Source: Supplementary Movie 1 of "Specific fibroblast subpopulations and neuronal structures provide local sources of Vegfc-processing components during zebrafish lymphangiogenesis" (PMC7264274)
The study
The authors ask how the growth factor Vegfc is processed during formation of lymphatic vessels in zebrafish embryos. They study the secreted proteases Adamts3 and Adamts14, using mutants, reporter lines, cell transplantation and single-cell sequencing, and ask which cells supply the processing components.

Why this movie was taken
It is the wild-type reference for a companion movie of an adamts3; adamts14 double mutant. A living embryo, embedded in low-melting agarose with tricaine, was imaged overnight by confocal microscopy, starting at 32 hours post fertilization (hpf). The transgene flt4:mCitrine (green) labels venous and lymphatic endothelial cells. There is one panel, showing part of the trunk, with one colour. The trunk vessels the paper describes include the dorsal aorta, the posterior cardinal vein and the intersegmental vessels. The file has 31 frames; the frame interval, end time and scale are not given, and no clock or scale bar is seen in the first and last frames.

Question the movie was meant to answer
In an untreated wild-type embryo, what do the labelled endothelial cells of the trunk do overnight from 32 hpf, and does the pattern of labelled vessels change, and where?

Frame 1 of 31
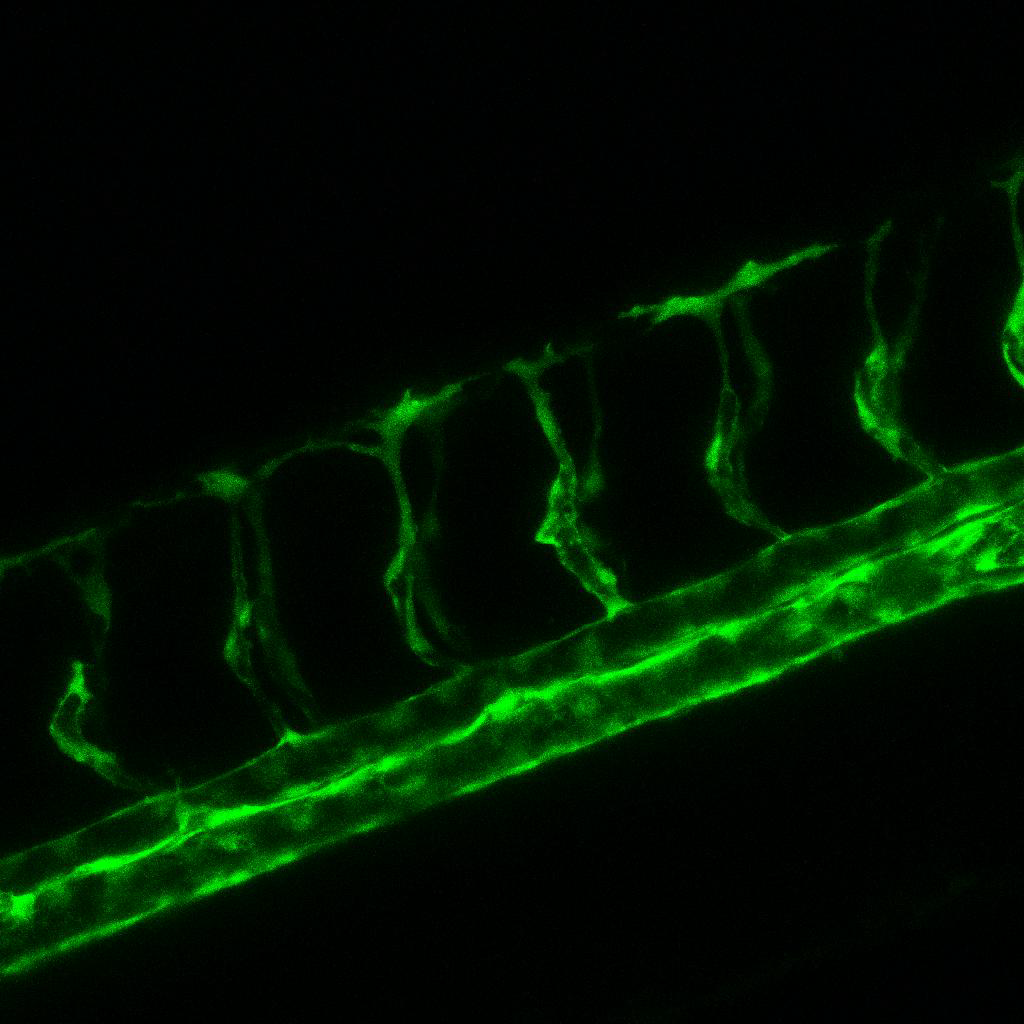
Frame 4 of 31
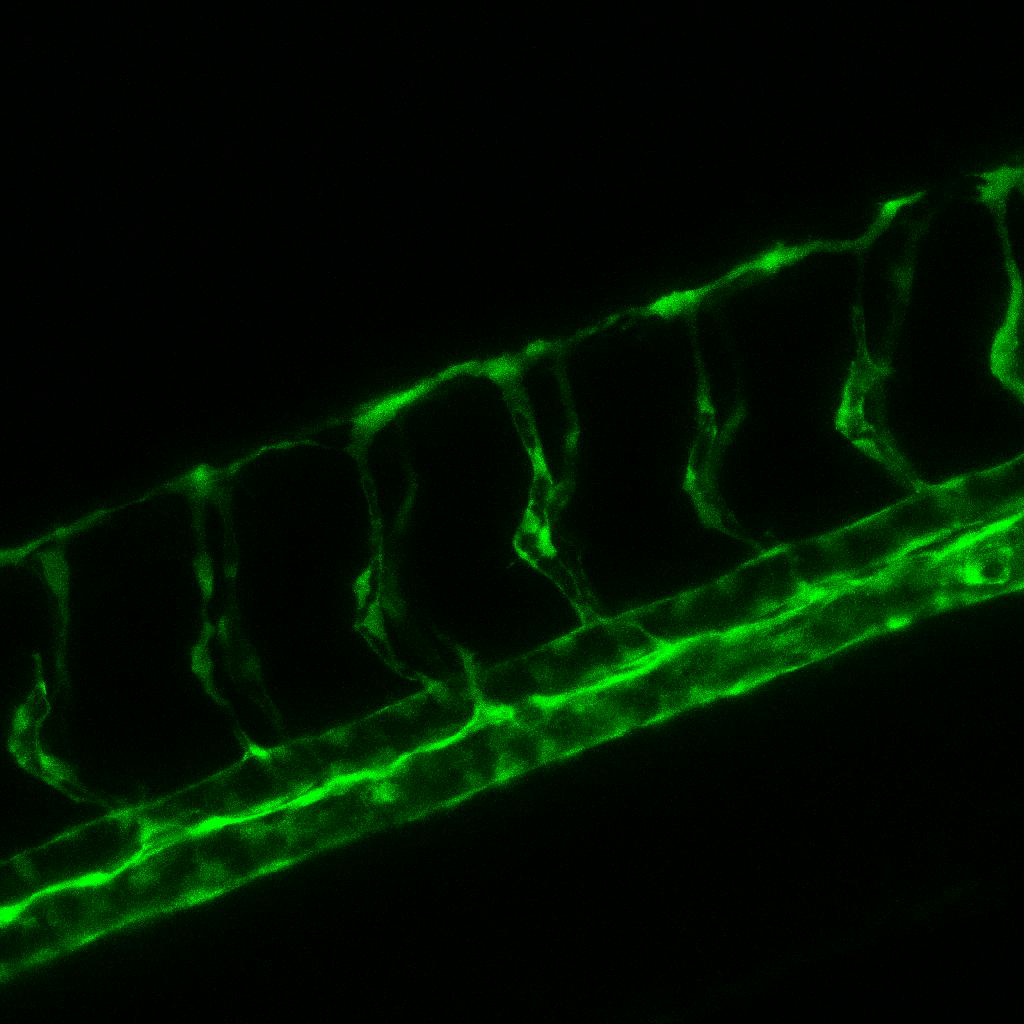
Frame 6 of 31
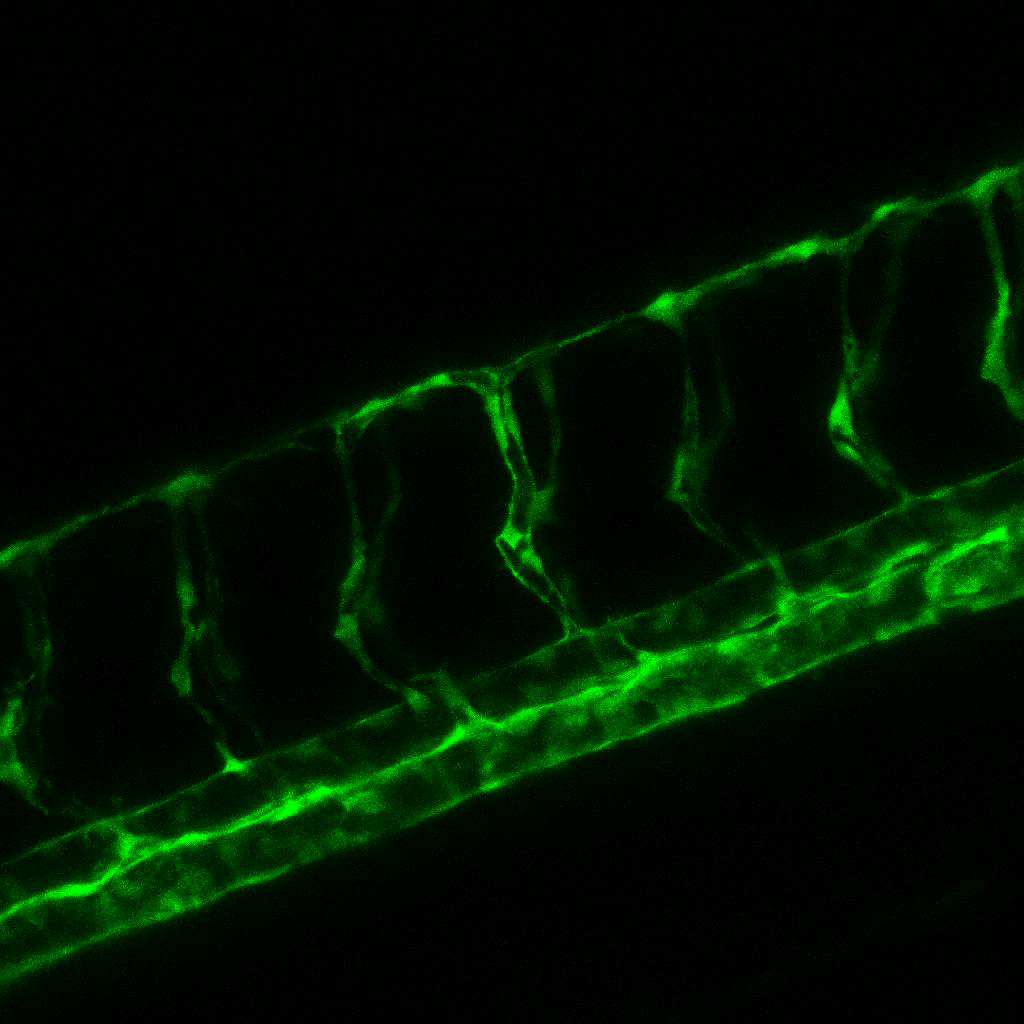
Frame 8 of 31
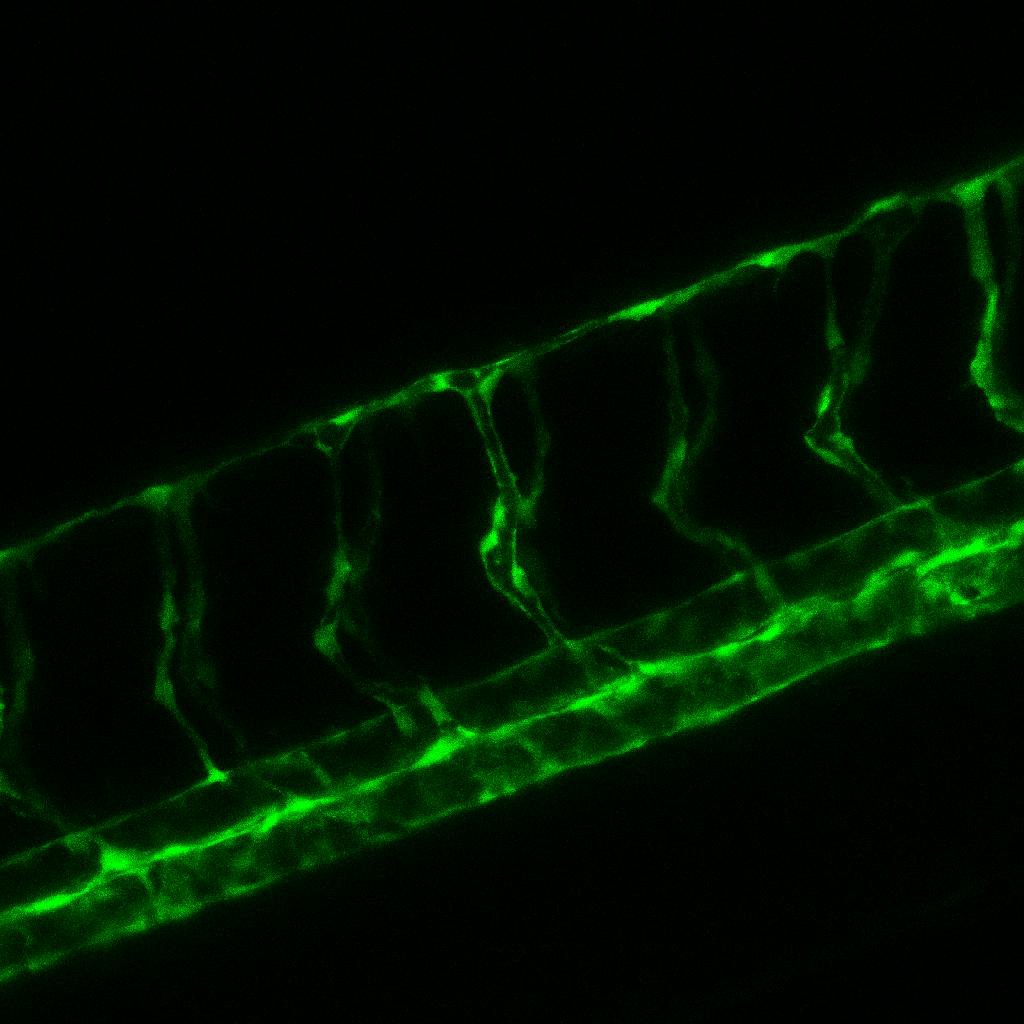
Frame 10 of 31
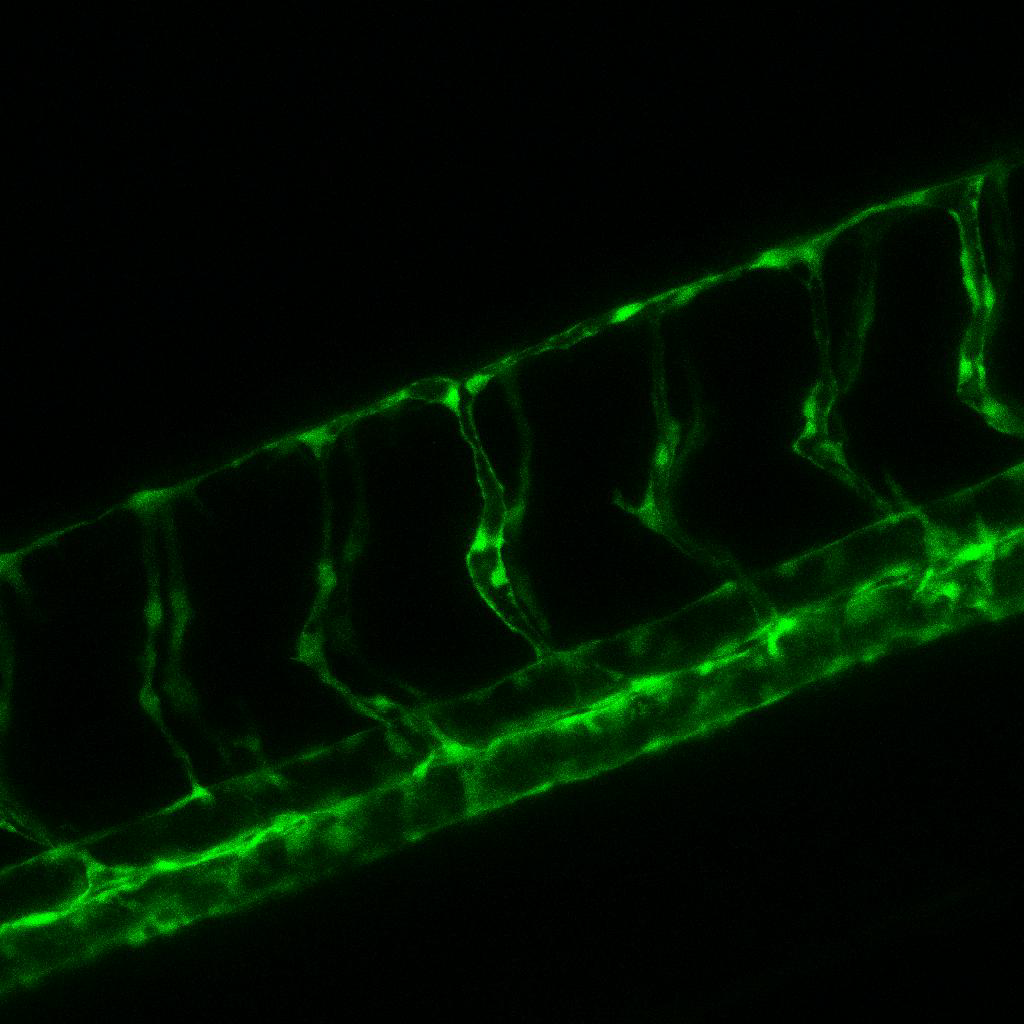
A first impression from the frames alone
A persistent ring of flt4:mCitrine-positive wall in the vein marks a later sprouting site, then appears to collapse, round up and disappear. Frames: a ring around a dark centre lies in or on the vein from frame 1, before any sprout there. A broad, pronged venous outgrowth rises just above it in frames 9-12 and joins the third vessel. The ring stays below the root (clear in frames 17 and 22-26), narrows to a short stalk by frame 29, becomes a solid round bright body in frame 30, and leaves only a small patch in frame 31. The notes do not mention it. Inference: it could be a transluminal pillar or fold, an unfused remnant between vein channels, a side-branch mouth, or an endothelial cell leaving the wall. The round body could be a cell entering division, detaching or dying, or a folded ring. A structure present before the sprout and at the same place raises the possibility that local vein architecture helps choose the exit site.

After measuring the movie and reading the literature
Changing loops of vein wall at vein-branch roots
In one zebrafish embryo a loop of vein wall hangs for many frames inside the main trunk vein under a new vein branch, but only two of five branch roots show such a loop, it was not clearly one continuous ring before the branch, and nothing shows that it chooses where the branch grows.

The main trunk vein is still being remodelled when veins and lymphatic precursors sprout from it. The first reader saw a ring of labelled vein wall under one new venous branch and proposed that it preceded the sprout, persisted, then collapsed and vanished.

The decisive test, re-slicing the z-stack, cannot be run, and the tests that could be run count against the ring as a site marker. Small dark holes lie near the site in frames 2-4 and 7-9, but frame 5 is a solid body, frame 6 a sheet and frames 10-12 prongs. One continuous ring from frame 1 is not shown. A ring detector finds no hit at the site in 7 of 31 frames and equally ring-like spots elsewhere in most frames. Followed over time, the site ranks first of 23 positions, but narrowly and with hand-placed anchors. None of the other 4 roots shows a clear ring in frames 1-8, before its sprout. The double mutant, whose venous sprouting is blocked, has a large ring in its posterior vein, perhaps at another body level.

The later part is real. From about frame 14 to 26 a loop of flt4:mCitrine-positive wall hangs from the vein roof, roughly 17 by 24 um by an inferred scale, plainly closed in 6 frames. It shrinks to a stalk by frame 29 and becomes a filled round body in frame 30. A second root has a similar loop, closed in one frame only. That makes 2 of 5 roots in one embryo; the other three show partitions or prongs.

The best explanation is reversible folding or bridging of the venous wall as the branch joins. This is inferred from shape. Such folds, bridges and pillars are described in the adjoining tail plexus over the same hours. The loop is larger than those pillars, and a branch mouth or overlap in projection cannot be excluded.

The ending differs from the description. Frame 31 shows two bright caps about 34 px apart, which suits a cell rounding up to divide. But a nearby lymphatic precursor also thickens in frame 30 and thins again without visible division, and the movie stops before daughters separate, so division is an inference from one event.

The passages of the paper that were read do not discuss this. Of the figures opened, Fig. 1e alone pictures a clear ring, about 15 um, beneath a venous root. What is left as new is a location: a transient wall loop at some trunk vein roots. Whether roots have more loops than the vein between them needs z-stacks from many embryos.

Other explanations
1. Mouth of the new vein, or of its partner on the other side, in projection: about 15%. For: at the root, clearest after connection. Against: hangs well below the roof, and holes are near the site in frames 2-4.
2. Wall wrapped round a blood cell, or a labelled phagocyte: about 10%. For: the mutant ring encloses bright granules in frames 12-13. Against: stays attached to the roof through about 12 frames with a dark interior.
3. Overlap of unrelated folds in projection: about 12%, and likely for frames 1-12, where the topology changes almost every frame.
4. A pre-existing structure that selects the exit site: about 3%. For: dark holes near this one site before its sprout. Against: not one continuous ring; 0 of 4 other roots show a clear ring beforehand; the mutant has a ring without a sprout, although its axial level may differ.
5. For the rounding: refolding or focal change about 30%, because a nearby lymphatic precursor also thickens in frame 30 and thins in 31 with no visible division; death or shedding about 25%, no fragments seen.

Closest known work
PMC10706262 (opened), the nearest: pillars in the zebrafish caudal vein plexus come from intraluminal folds, sprout fusion and lumen expansion; they are reversible, one-third of those at 28-32 hpf are gone by 48 hpf, and thin bridges break within an hour or two. Same: stage, embryonic vein, reversible partitions. Differs: tail plexus, not trunk cardinal vein; no secondary sprout roots. Left as new: at most the location, a large transient loop under a trunk vein root, at 2 of 5 roots.
PMC6026200 (opened): pillars in the caudal plexus after 36 hpf; says branching remodelling uses pillars near bifurcations. 
PMC6737902 (opened): three-way connections between sprouts and intersegmental vessels, with fate biased in the intersegmental vessel; passages read describe no vein ring.
PMC8205915 (opened): time-lapse of vein sprouting at 30-48 hpf, cites division of precursors in the cardinal vein at about 32 hpf; passages read describe no ring.
PMC8175082 (abstract only): intraluminal pillars in the ccm2-mosaic caudal vein.

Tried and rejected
Whole-image drift correction does not hold locally, so hand anchors and patch tracking were used. The first ring detector gave no output; the lighter one has weak specificity because the vein wall is full of cell-scale holes. Mutant detector scores are as high or higher, but come from a brighter, plexus-like posterior vein, so no quantitative comparison was made. An earlier statement that other roots lacked rings beforehand had not covered frames 1-4; it was then checked. Patch tracks at the other roots are approximate.

